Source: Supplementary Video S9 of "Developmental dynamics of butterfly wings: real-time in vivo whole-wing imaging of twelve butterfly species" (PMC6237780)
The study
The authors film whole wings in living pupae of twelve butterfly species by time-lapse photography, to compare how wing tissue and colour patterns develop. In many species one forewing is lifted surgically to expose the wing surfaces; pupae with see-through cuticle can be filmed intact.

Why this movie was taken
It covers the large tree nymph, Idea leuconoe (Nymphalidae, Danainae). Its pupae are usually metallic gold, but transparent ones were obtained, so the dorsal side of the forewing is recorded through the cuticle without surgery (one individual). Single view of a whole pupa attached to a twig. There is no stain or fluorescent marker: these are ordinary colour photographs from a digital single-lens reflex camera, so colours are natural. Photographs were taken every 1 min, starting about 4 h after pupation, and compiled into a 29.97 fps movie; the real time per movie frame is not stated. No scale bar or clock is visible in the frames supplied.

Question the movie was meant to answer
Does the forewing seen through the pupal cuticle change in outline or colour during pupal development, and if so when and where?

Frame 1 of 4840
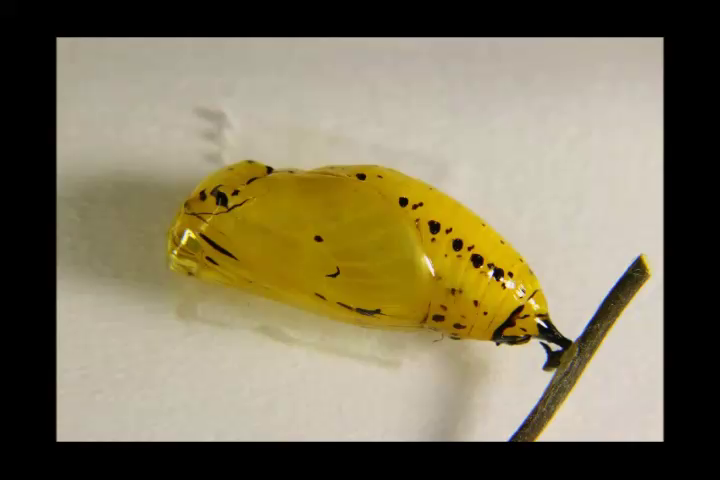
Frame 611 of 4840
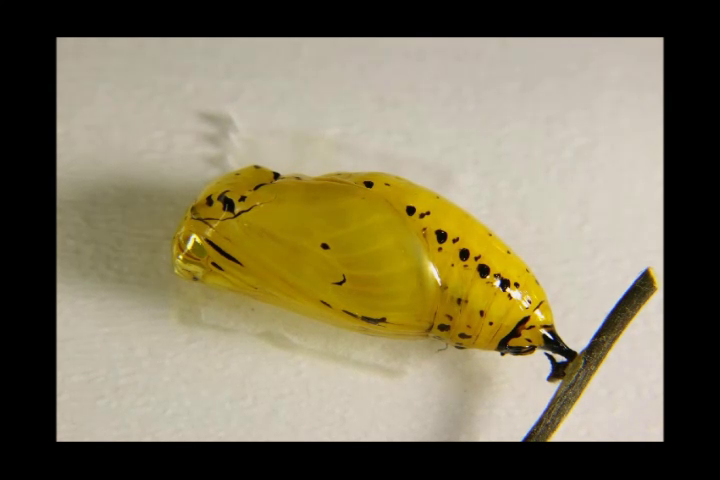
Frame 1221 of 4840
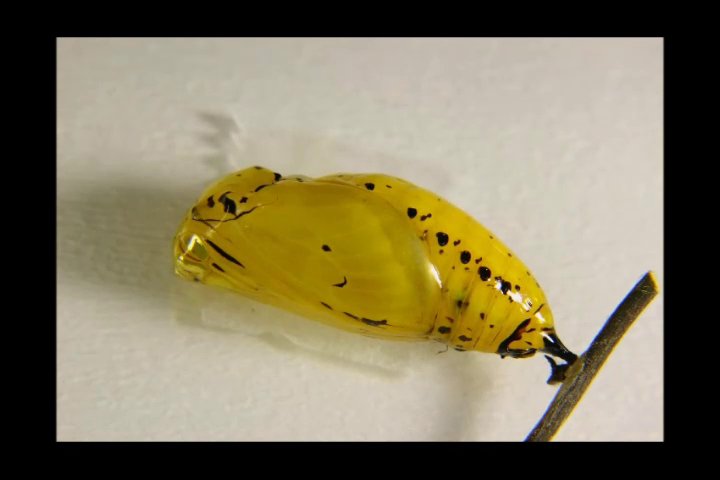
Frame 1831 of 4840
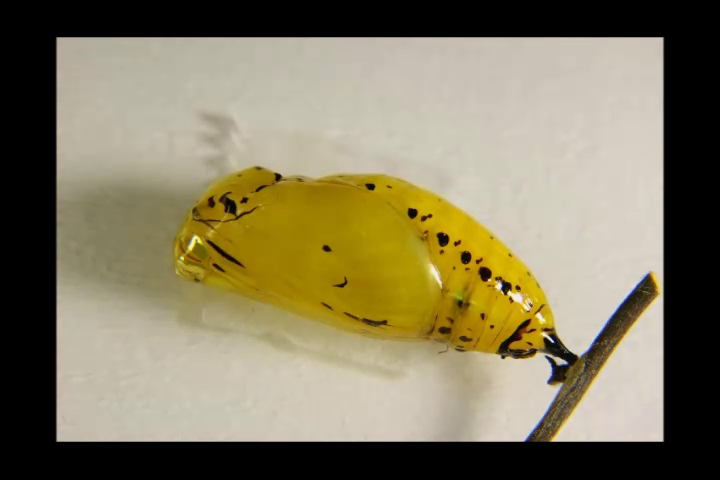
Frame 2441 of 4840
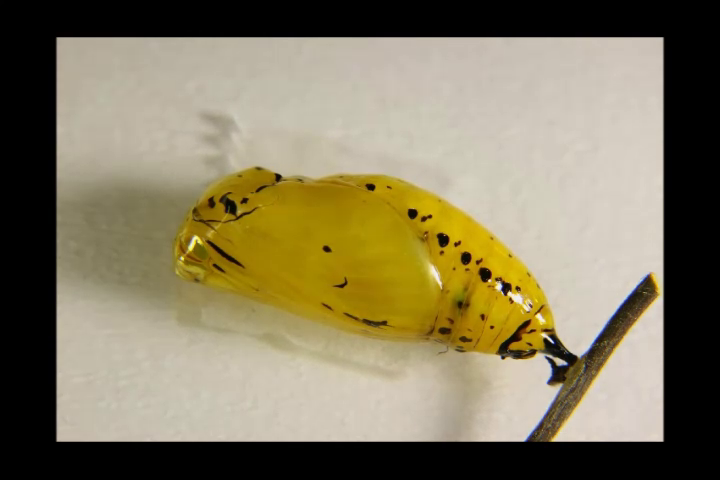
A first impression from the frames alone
The forewing edge withdraws slowly with a scalloped front, then returns quickly and closes the gap. A dull strip opens between the blade and the case margin. It is clear by 1221 and widest near 1381, narrower at 1519, and closed at 1657. Its inner border is scalloped between the veins and the strip is broader along the middle and dorsal part of the margin than near the apex. Withdrawal takes several hundred frames and the return far fewer, which suggests two different processes, for example gradual epithelial contraction or apolysis followed by growth, flattening or hydraulic refilling. A fully reversible edge is hard to explain by cell death at the rim alone. Shrinkage and re-expansion are reported in a lycaenid, so the novelty lies in the timing asymmetry and scalloping in a danaine filmed without surgery.

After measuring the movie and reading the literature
Butterfly pupal wing edge retreats, then returns faster
In one see-through tree nymph pupa, an edge inside the developing forewing creeps inward and then moves back toward the wing margin several times faster, a change the authors already mark in their figure and call peripheral adjustment.

What cannot be tested comes first: no section, membrane label or cell-death stain exists for this pupa, so which sheet moves, and why, is inferred.

A developing butterfly forewing is two epithelial sheets lying in a fixed cuticle case. In the transparent Idea leuconoe pupa the first reader saw a dull strip open inside the outer margin and then close quickly. It is real. With frames registered to a cuticle mark, all five kymographs show a front running outward at about frames 1400-1640. On the three lines tracked, the edge moves in at 0.8-1.2 px per 100 frames and out at 5.1-8.4 in the steepest part, or about 4-5 over the whole tracked return; the return is some four to nine times faster. Cuticle marks stay within 1 px through the return. This is one pupa, in frames rather than minutes.

Several results cut against the finding's wording. The blade is not seen to leave the case margin. On one or two lines a faint boundary is inset from the start, on another none is found early, and part of the 'opening' is rising contrast. A second dark band outside the front is clear on two of five lines; this fits one sheet seen through another, but is inference. The scalloped outline shows as pale lobes at veins, with a depth of only 1-2 px.

Of five other movies opened, two danaines, Ideopsis similis and Danaus chrysippus, show an inset edge that steps outward quickly. Slow retreat beforehand is visible only in Ideopsis; in D. chrysippus the edge is almost still. J. almana shows retreat and return by eye. The lycaenid and pierid movies could not be judged.

The source paper already reports it. It names peripheral adjustment for this pupa, and Fig. 7a puts arrows on the strip in seven panels as edges of the ventral epithelium. Fig. 2 documents ventral decrease then increase in J. almana, without a clean speed difference. The Discussion weighs rim cell death, apolysis, shrinkage and haemolymph flow. The nearest outside paper, PMC8320941, follows slow and fast phases and fusion of the sheets in Zizeeria maha.

So the observation is confirmed and the idea of loss then expansion is the authors' own. What remains new is a ratio for one unoperated pupa. Whether the return is growth, flattening or fluid filling cannot be told from colour photographs.

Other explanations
(1) Whole blade, both sheets, leaves and regains the case edge (apolysis then refilling), about 9%. For: an outer band also moves, and an early inset edge is absent on line C. Against: a second boundary lies outside the moving front on B and C. (2) Optical or fluid layer, no tissue movement, about 5%. For: part of the opening is rising contrast. Against: the front travels coherently on 5 of 5 lines with vein-linked lobes, and a fast outward step recurs in two other species. (3) Drift, splice or lighting, about 1%. Against: marks fixed to under 1 px after frame 1100. (4) Rim cell death as sole cause, under 1%: it gives no outward return. The speed ratio also assumes a constant number of photographs per movie frame; that is unstated, and matching Fig. 7a panel times to frames by eye was not cleanly linear (inference), so the ratio is in frames, not minutes.

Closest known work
PMC6237780 (source; opened): same movie, same strip, same reading; no Idea speed ratio or scalloping. PMC8320941 (opened, passages): nearest outside paper. Z. maha forewing under forewing-lift; ventral edge moves in slowly then faster until about 67 h, expands at about 72 h, sheets coalesce by 76 h; areas quantified; model of slow peripheral degradation, shrinkage, then expansion. Its retreat lasts far longer than its expansion, so the timing asymmetry is of a known kind; differs in family, surgery and resolution. PMC3931798 (opened, passages): J. orithya hindwing; rim degeneration, then the bordering lacuna disappears as the wing proper expands. PMC3673169 and PMC13026668: seen as listings only. What is left as new: the ratio in frames for one unoperated Idea pupa.

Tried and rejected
Phase correlation on abdomen windows failed or locked to static highlights; a cuticle mark was used. Free-window gradient tracking jumped between bands; only constrained tracking for frames 850-1600 is used. Line D jumps from 44.8 to 39.1 px at frames 847-901; that step is excluded. In other movies, one Ideopsis line of three shows no clear edge and D. chrysippus shows almost no retreat. Z. maha and Pieris gave no edge with a filter that finds it in Idea, Ideopsis and Danaus; uninformative, not absence. My earlier statements that Fig. 2 and D. chrysippus show the same asymmetry are withdrawn.

